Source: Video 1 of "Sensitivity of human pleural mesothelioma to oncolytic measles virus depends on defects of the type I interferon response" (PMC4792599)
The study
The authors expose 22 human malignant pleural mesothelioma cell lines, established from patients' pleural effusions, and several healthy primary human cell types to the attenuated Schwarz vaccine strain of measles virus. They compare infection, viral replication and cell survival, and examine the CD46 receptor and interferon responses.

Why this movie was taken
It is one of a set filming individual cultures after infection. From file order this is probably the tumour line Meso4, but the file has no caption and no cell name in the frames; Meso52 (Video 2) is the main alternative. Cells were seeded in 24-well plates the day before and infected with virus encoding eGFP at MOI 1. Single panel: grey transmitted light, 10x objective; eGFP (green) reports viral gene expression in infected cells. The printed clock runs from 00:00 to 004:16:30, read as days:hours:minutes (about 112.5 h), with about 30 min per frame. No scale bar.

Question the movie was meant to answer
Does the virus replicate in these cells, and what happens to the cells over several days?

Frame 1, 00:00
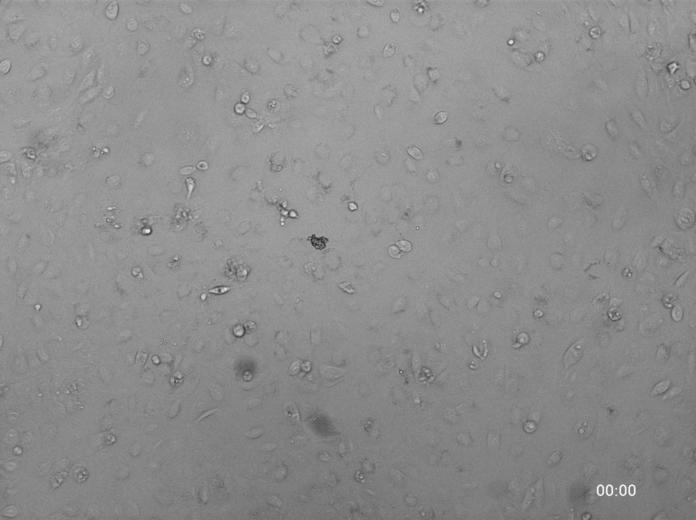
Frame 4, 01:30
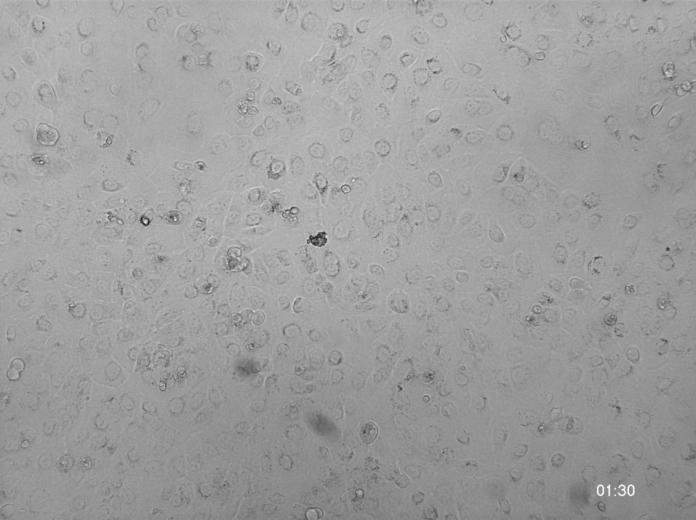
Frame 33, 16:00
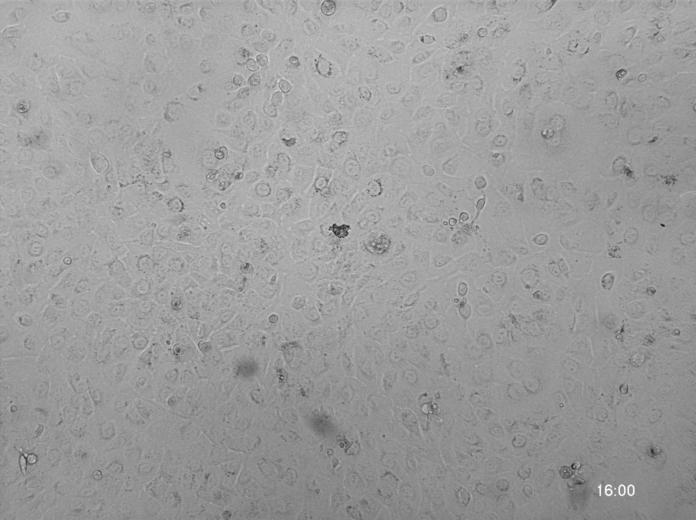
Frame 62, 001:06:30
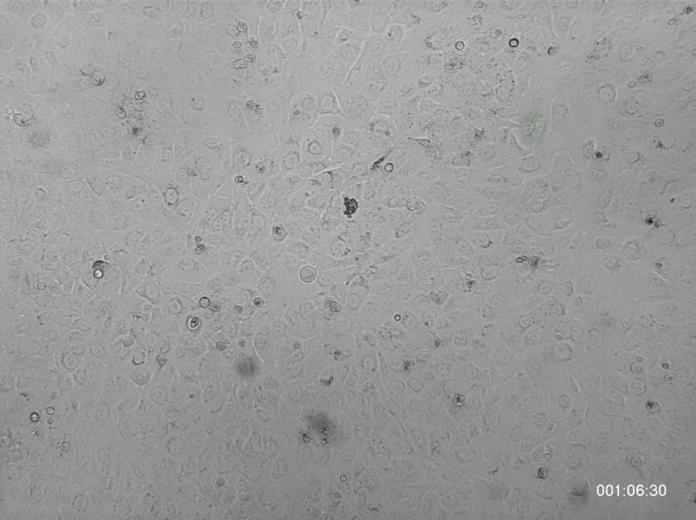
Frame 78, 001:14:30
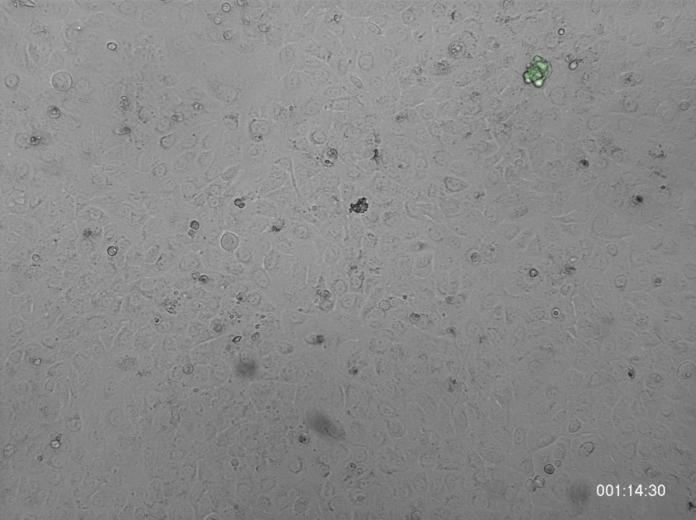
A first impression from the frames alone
The only visibly infected cell was a multinucleate giant before infection could have made it one. Seen: one broad cell holds at least three clustered nuclei in the first hours. It is the only cell to become eGFP-positive (trace at frame 59, steady by frame 61). Known: newly made H and F need many hours to fuse neighbours, so the multinuclearity predates viral fusion. Inference: giant or polyploid cells may be a rare permissive subset in an otherwise restrictive culture. Possible routes are larger virus capture, more CD46 surface, debris-associated uptake, or a weakened interferon response. It is one case, so chance is a real alternative, and large size may also ease detection.

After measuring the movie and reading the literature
The one visibly infected cell was already multinucleate
In one filmed field of a mesothelioma culture that resists vaccine measles virus, the single cell seen to glow with viral reporter (1 of 1) already held several nuclei by three hours, probably too early for the virus to have fused it, but this does not show that such cells are easier to infect.

What is missing comes first. The claim that giant cells are a permissive subset needs infection frequency by nuclear number and surface area in many cells, with CD46 and interferon measured per cell. None can be had from this film, and the partial comparison with other films went against it.

What is seen is narrower and holds. The film shows a tumour culture classed as resistant to vaccine measles virus. Colour is present only at frames 59 and 61-80, at one place, and is exactly zero elsewhere. The display clips weak signal, so this is the only visibly positive cell, not necessarily the only infected one. Followed backwards, it is the broad, pale cell first noted. Its nuclear cluster is clear from 3 h, three nuclei are plain at most frames from 10 to 17 h, and the cluster leads to the green cell at 29-30 h. Frames 1-3 are blurred, frames 44-48 are weak, and a second patch of nuclei lies about 50 px away; the smooth path makes a swap unlikely. The cell later rounds, blebs and bursts. So 1 of 1 visible positive cells was multinucleate before newly made viral protein could plausibly have fused it. Fusion by incoming particles is not excluded.

Why this cell is untested. It covers roughly 1-2% of the field (rough outlines differing two-fold). That is more than an average share, so surface helps; it is also small enough that chance alone is not comfortable. But it was chosen after the event, and the total share of multinucleate cells is unknown. Another probable multinucleate patch stayed dark.

In the film that is Meso52 by order, spindle cells turn green near one very large flat cell that stays dark when viewed. In Meso150 the early positives viewed are mostly spindle-shaped, though one large spread cell is positive later. In primary mesothelial cells, two of two examined positives look mononucleate. These are other cell types and were not fully scored.

The source paper reports no replication in Meso4 and a flat four-field average; passages read do not mention this cell. Supplementary pages 2-3 and Figures 2-7 were not seen. It is the only paper I opened; related work was seen as abstract openings.

My judgement: a real single event, most likely chance weighted by size. Scoring the authors' other Meso4 fields would be the first test.

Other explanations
1) Multinucleate cells intrinsically more permissive: about 0.15. For: the 1 visible positive is a rare type, low area share. Against: n=1; another probable 3-4-nucleus patch in the same field stayed dark, its boundary uncertain; a very large flat cell stayed dark in s003; ordinary cells positive in three other films. Mechanism untested.
2) Detection bias: about 0.1. For: overlay is exactly zero elsewhere. Against: the cell was flat when first visible, which should dilute signal.
3) Fusion by incoming particles in the first 1-3 h: about 0.05. Frames 1-3 cannot exclude it, and the delay between adding virus and film start is not stated in the passages read.
4) Mis-tracking at frames 44-48: about 0.04.
5) Autofluorescence of a dying cell: about 0.05. Against: colour starts about 3.5 h before rounding; other rounded or dying cells in the field show no colour.
6) Debris-associated uptake: untested. A dark granule stays near the nuclei through much of frames 1-47; other cells also carry debris.
These are not mutually exclusive.

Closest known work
Nearest opened paper: PMC4792599 (source, passages read). Same culture and film; reports resistance but not this cell. What is left as new is one anecdote: the one visible positive cell was already multinucleate.
Not opened, abstract openings only: PMC5923373, tumour lines contain multinucleate giant cells, no virus; PMC4891019, failed abscission makes multinucleate cells, no measles; PMC10374626, cell state predicts herpes infection outcome, different virus and not nuclear number; PMC11360263 and PMC10604969, cytomegalovirus generates giant cells, opposite direction. Work linking cell size to infection is a lead from memory only; a check did not find it.

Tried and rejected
Searched all frames for other green objects: none. Display fault as cause of green loss at frame 81: rejected, ghost remains. Automated nuclear count: failed as a census, counts debris. Area outline: two-fold disagreement. Plain green threshold failed in s003 because the whole image is tinted; background subtraction used instead. Nuclear number was not scored for every positive cell in other movies, so no statistical comparison was made. Supplementary page 2 and Figures 3 and 6 were requested after the call limit and not seen.

